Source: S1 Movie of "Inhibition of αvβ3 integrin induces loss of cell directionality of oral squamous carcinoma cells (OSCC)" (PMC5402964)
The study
The authors test how DisBa-01, a recombinant snake-venom disintegrin with an integrin-binding RGD motif, affects migration and adhesion of cultured human cells on fibronectin. They use fibroblasts (BJ) and oral squamous carcinoma cells (SCC25).

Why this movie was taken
It is the fibroblast part of the migration assay. BJ cells were plated in serum-free medium on glass-bottomed dishes coated with fibronectin (2 µg/mL) and left 1 h at 37°C before imaging. Left column: transmitted-light images (labelled DIC; the methods say phase microscopy, 10x objective), no fluorescent marker. Right column: manual tracks of migrating cells, drawn as lines; the meaning of the different grey shades is not stated. Rows: top, control (fibronectin only); middle, 2 µM DisBa-01 in the media; bottom, 2 µM DisBa-01 in the substrate coating. One frame every 10 min for 8 h; printed clock 00:00 to 08:00 (h:min). No scale bar is given.

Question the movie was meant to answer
Does DisBa-01, in the media or in the substrate, change the speed or directionality of fibroblast migration on fibronectin, or not?

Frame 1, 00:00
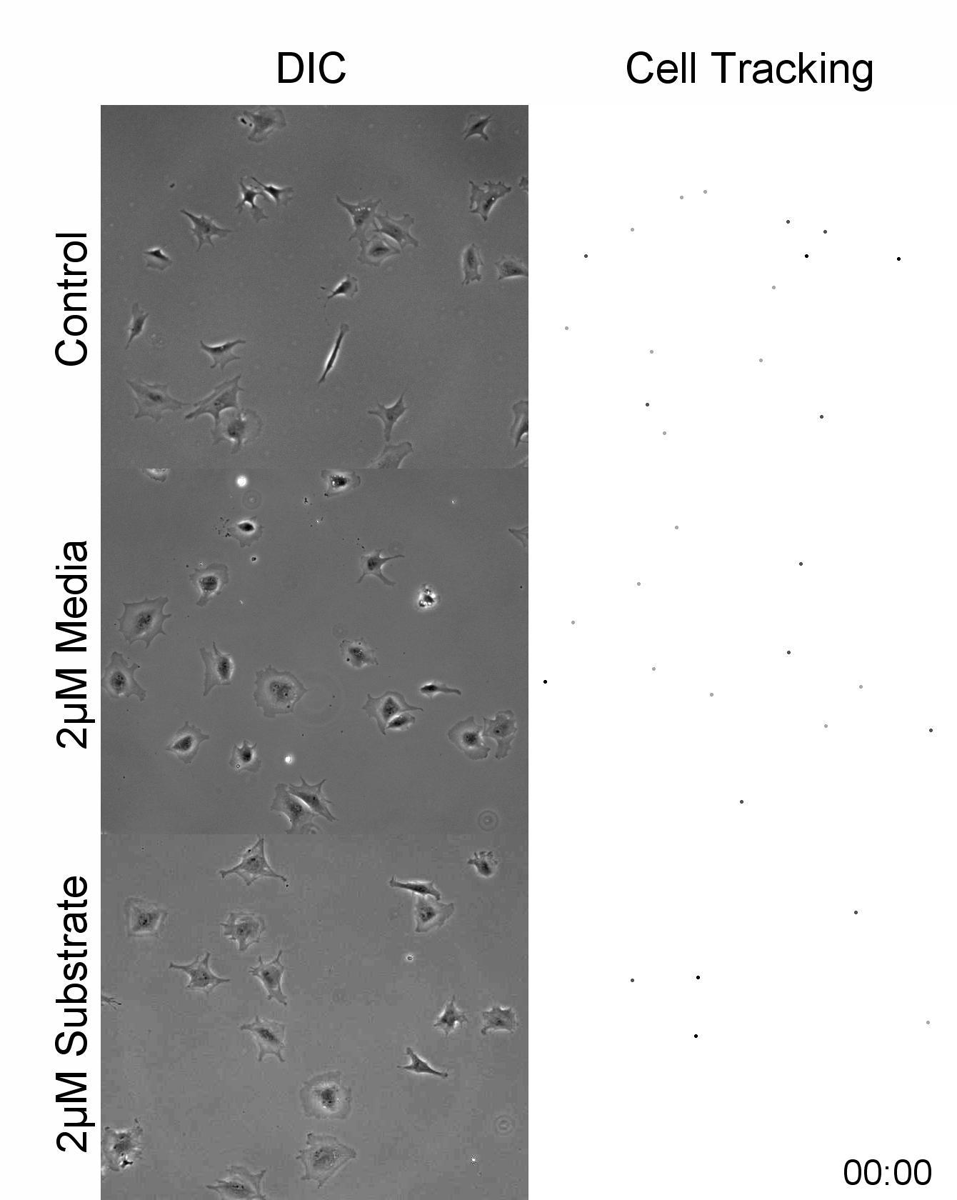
These BJ fibroblasts crawl by gripping fibronectin through integrins, mainly α5β1 and αv-class receptors such as αvβ3 in fibroblasts generally. Actin polymerisation pushes a lamellipodium forward, bound integrins link that actin to the substrate through talin and other adaptors, and myosin pulls the body up as rear adhesions release. Speed therefore depends on adhesion turnover, and directionality on one front dominating its rivals. DisBa-01 carries the RGD motif that these integrins recognise. Dissolved in the medium, it could occupy receptors and compete with fibronectin; fixed in the coating, it could instead serve as an extra foothold. Without serum, the supplied coating should dominate adhesion, although fibroblasts can secrete their own fibronectin.

After an hour of plating, most cells in all three conditions have attached and spread, so neither form of DisBa-01 has prevented adhesion. Control cells are largely angular, with several pointed processes and one slender spindle. In the media condition several cells are broader and rounder, with a thin skirt around a dense centre, and a few bright, rounded bodies are probably unspread or dying cells. Substrate cells mix both forms. Many cells have no single clear front. The tracks are still only starting points, so migration cannot yet be compared.

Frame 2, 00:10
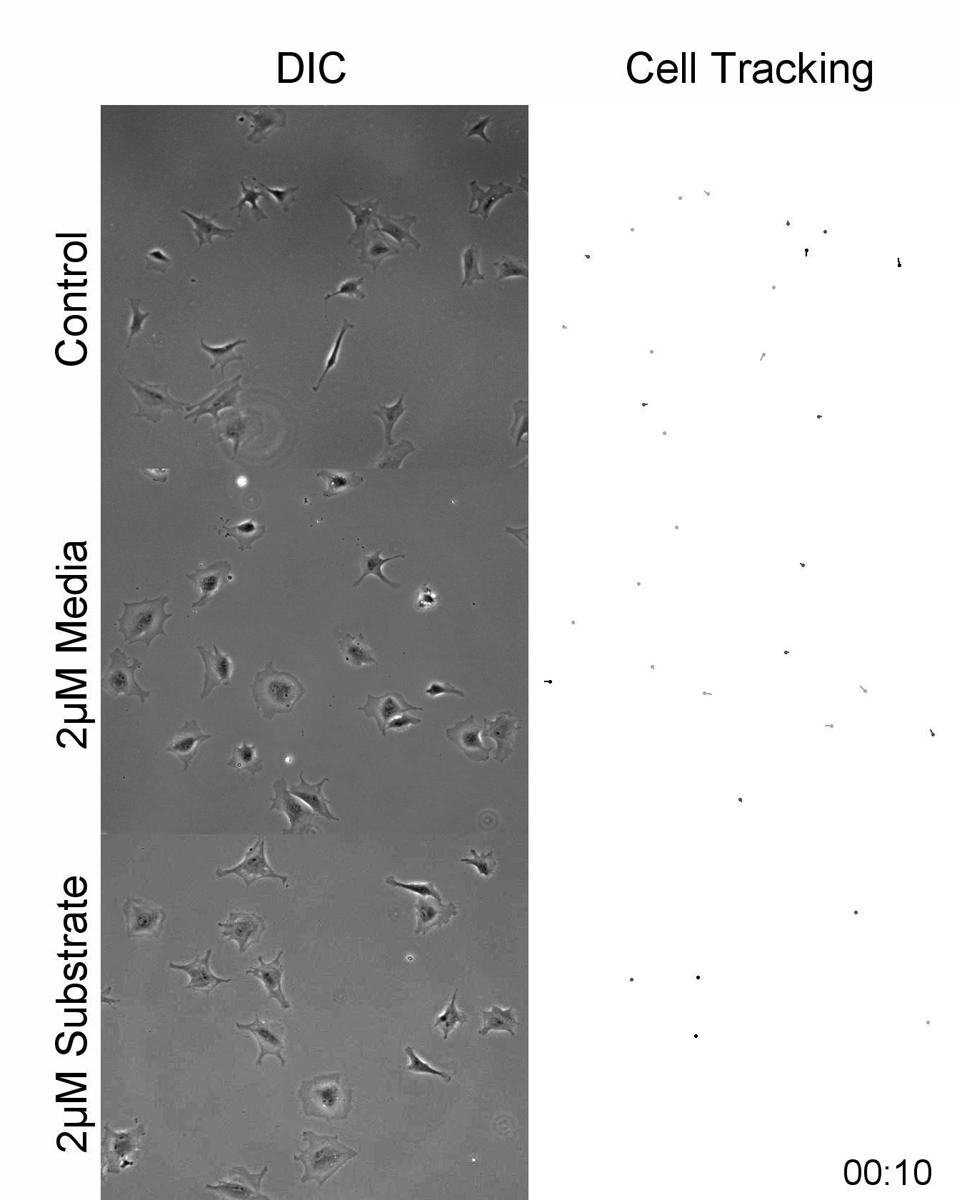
The fibroblasts are mostly still remodelling their edges, with little net crawling: protrusions shift faster than cell bodies move. In the control, the slender spindle cell lengthens at both ends. Neither end has yet become a clear rear, so actin-driven extension is probably outpacing any release of adhesions, and the opposing pulls largely cancel. A neighbouring cell draws into a more tapered shape behind a pointed tail.

With DisBa-01 in the medium, two cells that had rounder skirts push out a pointed extension on one side. Enough integrin-substrate grip therefore remains for edges to advance and hold, though which receptors provide it cannot be seen. The broadest cells there barely change. They may still be spreading evenly, with no dominant front.

Short tracks now appear in the control and media rows, while the few substrate tracks remain almost points, even though some substrate cells change outline. One interval and so few tracks cannot establish a difference in speed, and directionality cannot yet be judged.

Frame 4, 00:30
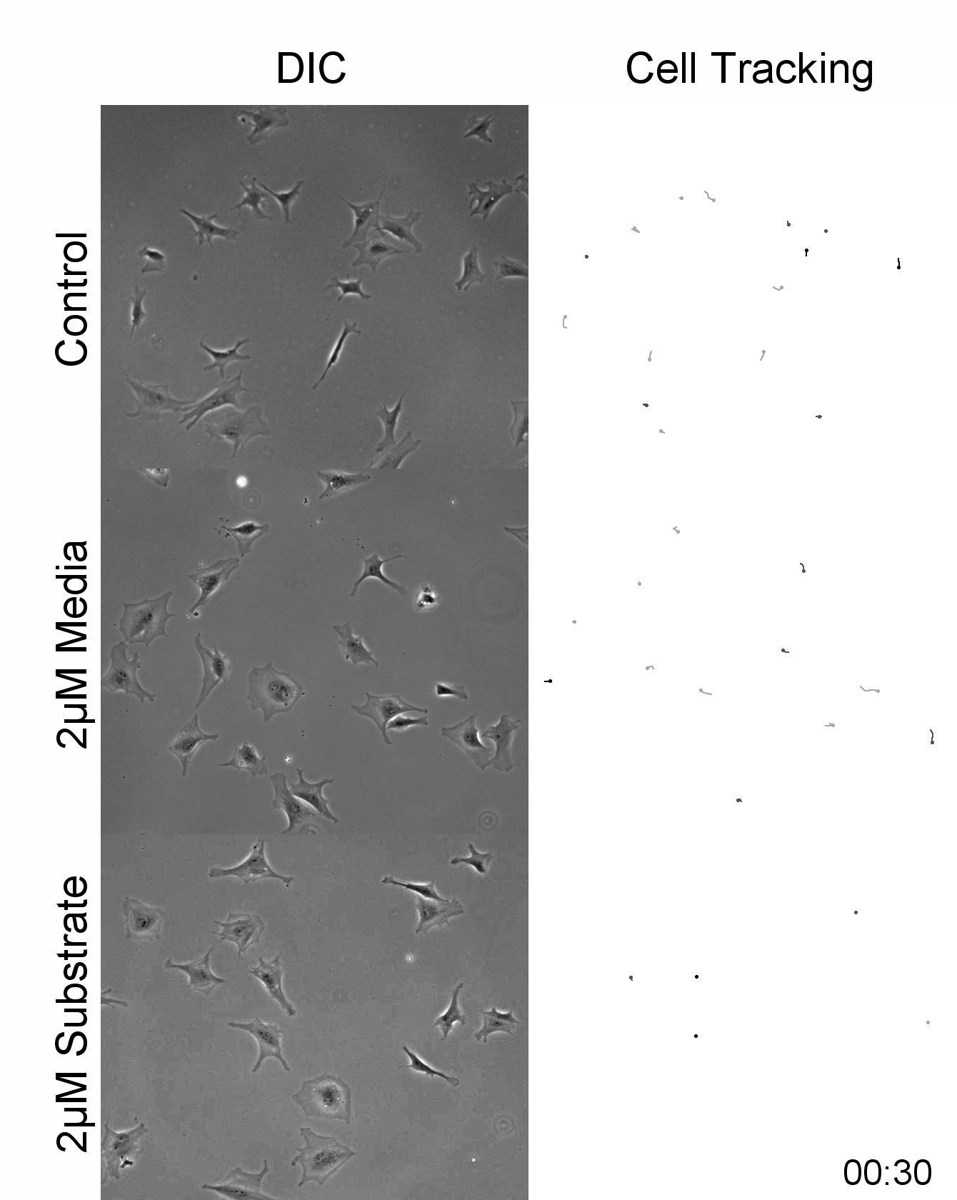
Several fibroblasts are now trading their rounder or many-pointed outlines for elongated ones, the step that can settle a front and a rear, although most cell bodies have barely moved. With DisBa-01 in the medium, one cell draws out a long process, its neighbour above becomes more tapered, and a previously rounded cell turns triangular. Dissolved disintegrin therefore does not stop these cells from extending and holding new edges.

A front and a rear are already settled in one small cell in the media condition. Its single narrow process broadens into a lamella, the dense body moves toward it, and the opposite pointed end is pulled in to a blunt edge, so its track lengthens. Actomyosin contraction probably freed the rear adhesions while the process held as the front. A control cell instead pulls in its tail but sprouts several short processes, so retraction alone did not give it one direction. The control spindle cell has stopped lengthening.

On the DisBa-01 coating, cells likewise extend processes, but the few tracks remain nearly points. Shape polarity is preceding displacement there; too few cells are tracked to call them slower.

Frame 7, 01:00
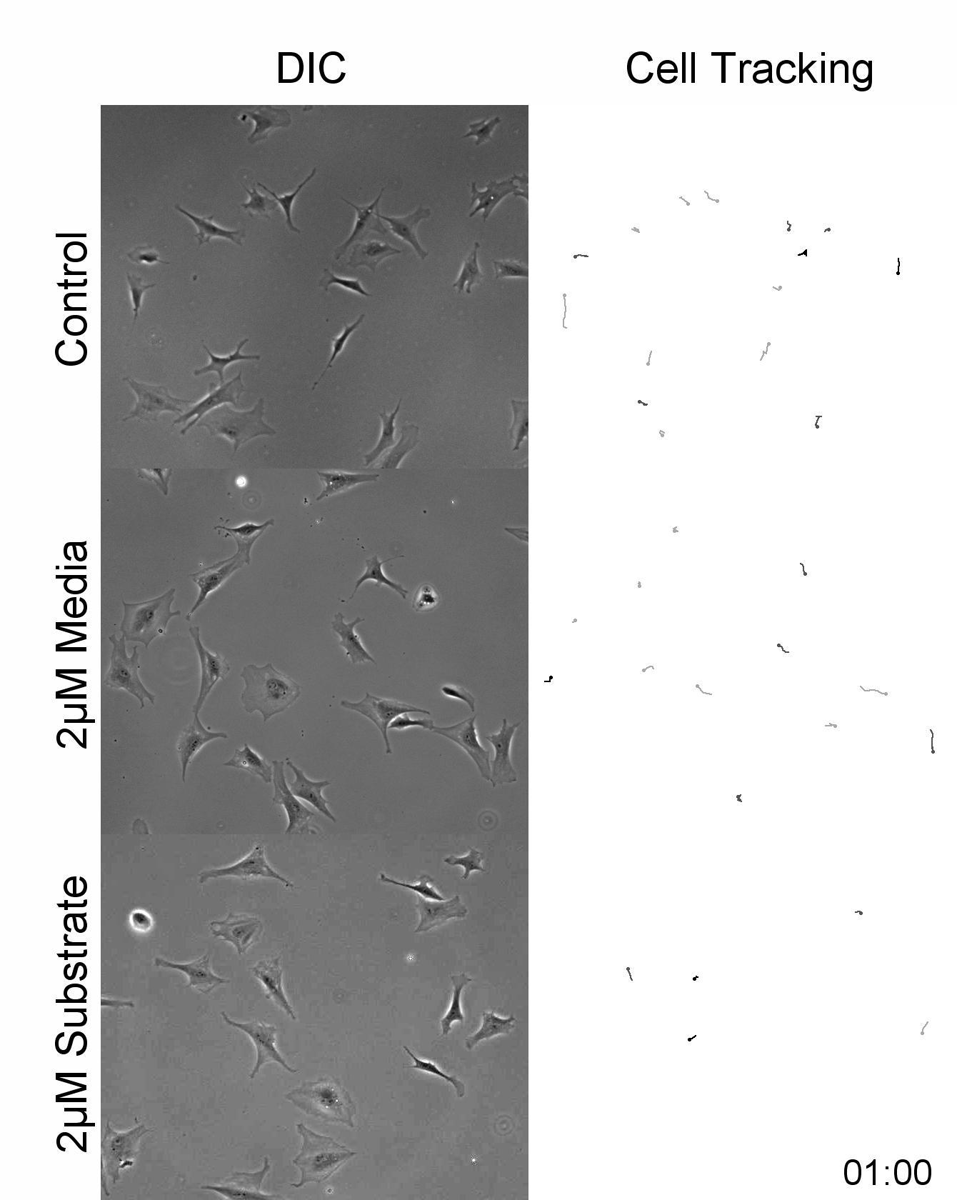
Polarity is now turning into displacement in some fibroblasts. A control cell near the field's edge advances steadily with a broadened front and a tapering tail, drawing one of the longest, straightest tracks so far. The control spindle cell has also resolved its tug-of-war: the body shifts toward one thickening end while the other thins to a tail still attached at its tip. Front adhesions are probably holding while myosin strains the rear ones. A nearby many-pointed cell simplifies into a spindle.

In the media condition, cells keep extending new processes, and the broad, round-skirted cell becomes more angular. On the DisBa-01 coating, the large round cell also becomes more elongated, and tracks that were points are now short lines, so those cells do move.

One spread cell on that coating contracts and rounds into a compact, bright body within about 20 minutes. This is probably mitotic rounding, though detachment or death is possible; division would decide it.

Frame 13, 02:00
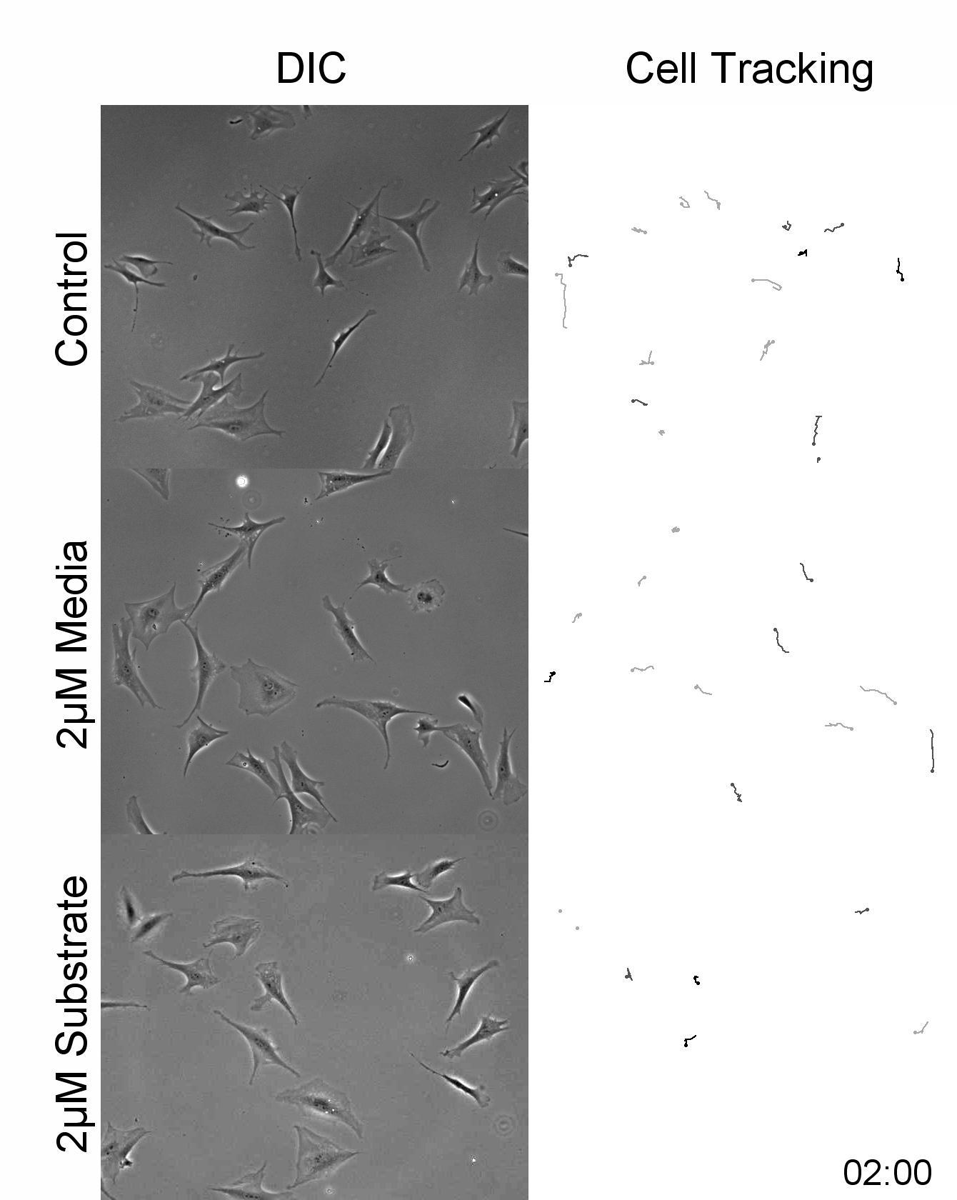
The rounded fibroblast on the DisBa-01 coating was in mitosis. It stays compact until 01:20 and blebs vigorously at 01:30, probably as the contracting cortex drives cytokinesis. By 01:40 it has become two flattening daughters, which are paired spindles by 02:00. Both daughters regain substrate grip within about 30 minutes, so this coating permits division and re-adhesion, and they start as two new track points.

With DisBa-01 in the medium, a bright, compact body grows an irregular spread skirt. It was therefore a late spreader, not a dying cell, and dissolved disintegrin has not blocked its attachment.

The fast control cell near the edge stalls and turns as it reaches a neighbour, its long tail still anchored. Contact inhibition is possible, but one encounter cannot show it. Another control cell moves sideways, then broadens. Most substrate tracks remain short and bent, but they are few, so slower migration there is only a hint.

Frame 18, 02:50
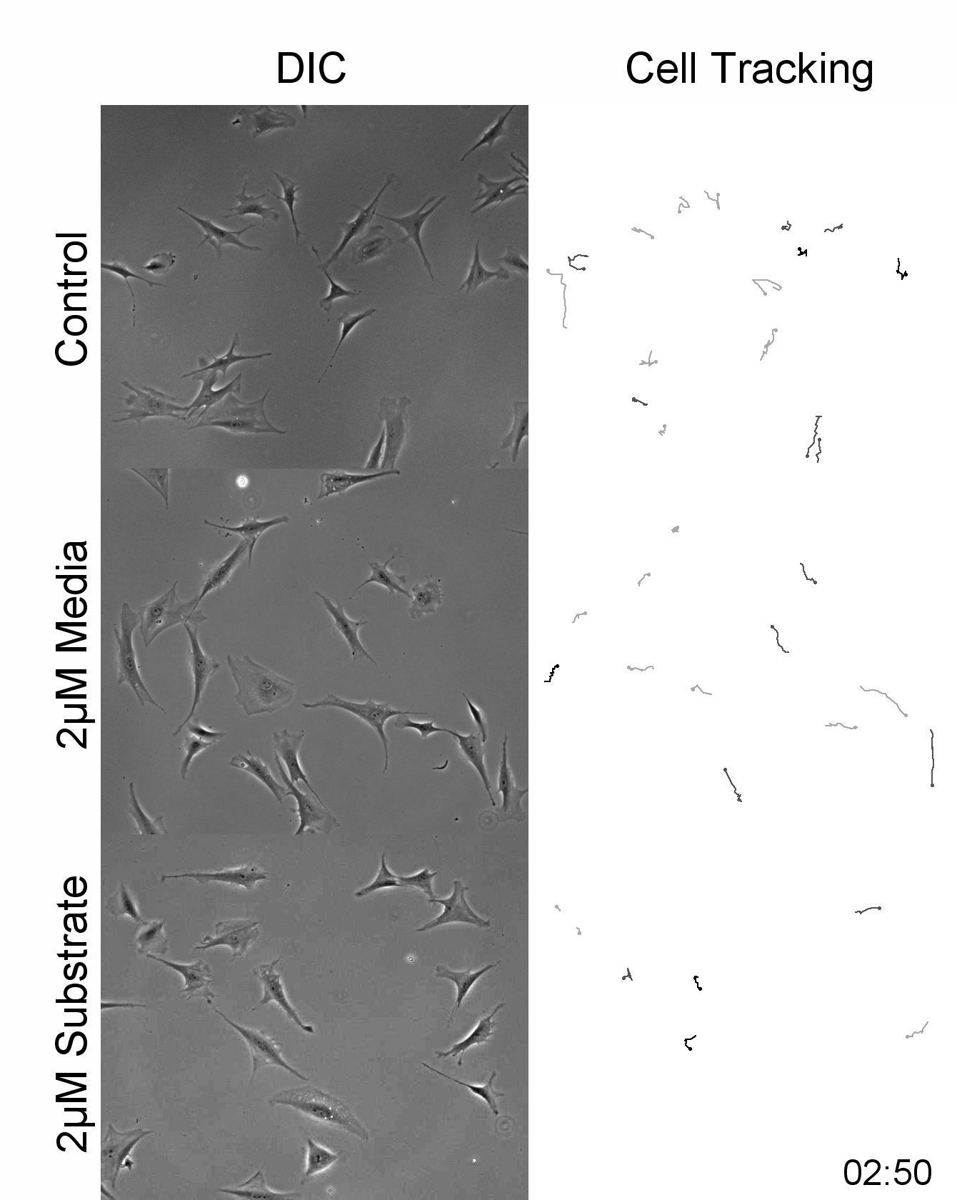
A fibroblast in the DisBa-01 medium divides: the triangular cell draws in by 02:10, becomes bright and compact by 02:20 with one process still anchored, is two-lobed at 02:40, and has split into two flattening daughters by 02:50. Dissolved disintegrin therefore permits both the loss of adhesion during mitotic rounding and rapid re-adhesion afterwards. On the DisBa-01 coating, a broad cell abruptly shrinks at 02:50; it may be entering mitosis or simply retracting.

In the control, the contact encounter now looks more like contact inhibition. The fast cell leaves sideways, its old tail thinning, while its neighbour, which had been approaching, reverses and becomes compact. A spontaneous turn remains possible. The spindle cell's body keeps moving into its front while the tail thins with its tip still anchored, so the cell as a whole barely shortens.

Several media cells extend fairly straight paths, and two substrate cells also make steady progress, so the hint of slower substrate migration has not strengthened.

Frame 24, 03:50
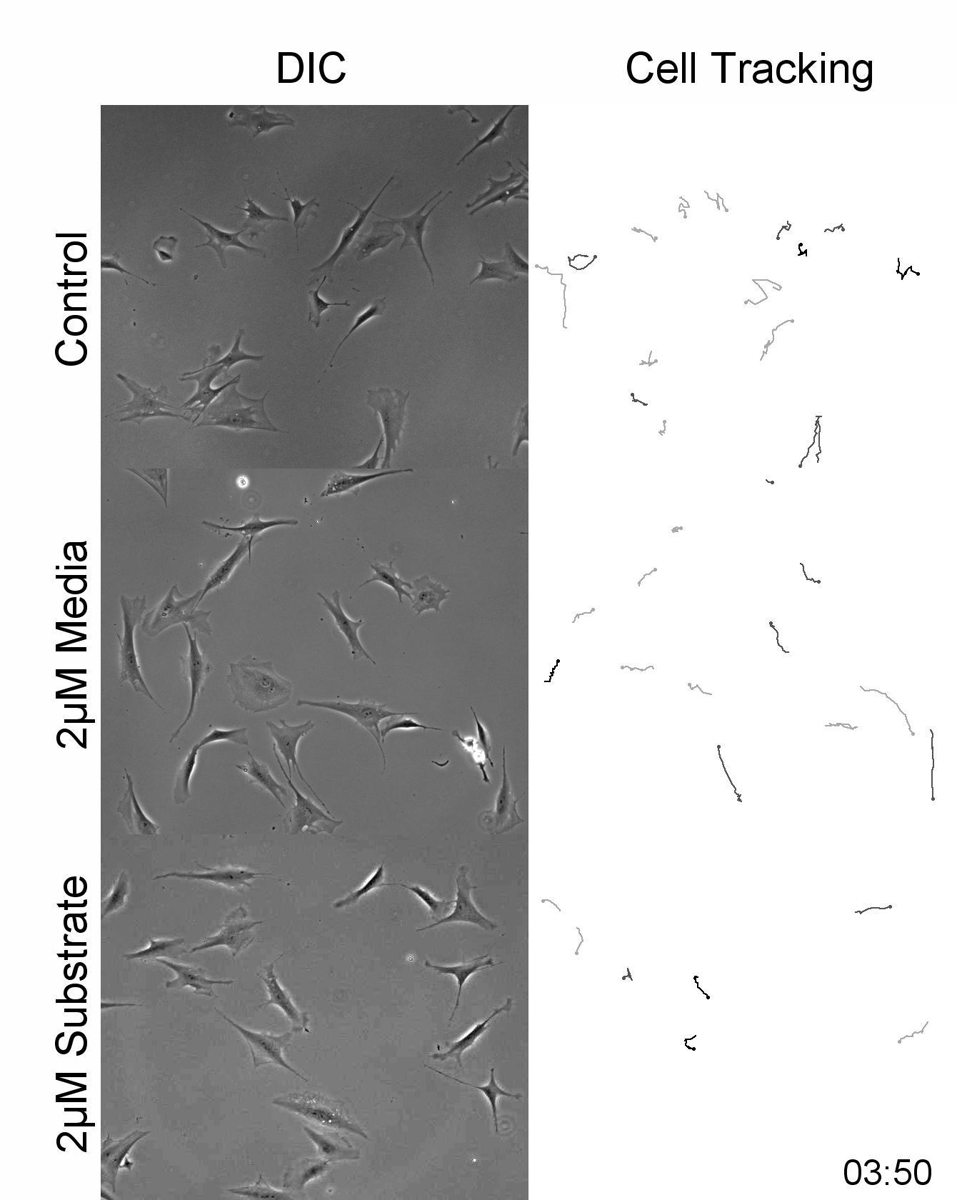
Two more fibroblasts pass through mitosis, both exposed to DisBa-01. On the coating, the cell that shrank at 02:50 was indeed entering division. It contracts a little further but keeps pointed corners attached instead of becoming a bright sphere, is cleft in two by 03:10, and has two broadly spread daughters by 03:20. Rounding was therefore incomplete, and the daughters regained adhesive area within about 10 minutes. In the media condition, a tapered cell rounds up from 03:10 with thin processes still anchored at both ends, becomes two-lobed at 03:40 and remains bright and knobbly at 03:50. Cytokinesis is probably under way or just finished, but the bodies have not yet flattened.

Earlier daughters show what follows. On the coating, they elongate and diverge, adding length to both tracks; in the media condition, they stretch into slender cells still joined end to end. Both forms of DisBa-01 therefore permit post-mitotic spreading.

Control cells differ widely in persistence. The spindle cell keeps advancing ahead of its thin tail, while the small cell from the contact encounter curls almost back on itself. Some media tracks remain notably straight, so dissolved disintegrin does not abolish directional crawling.

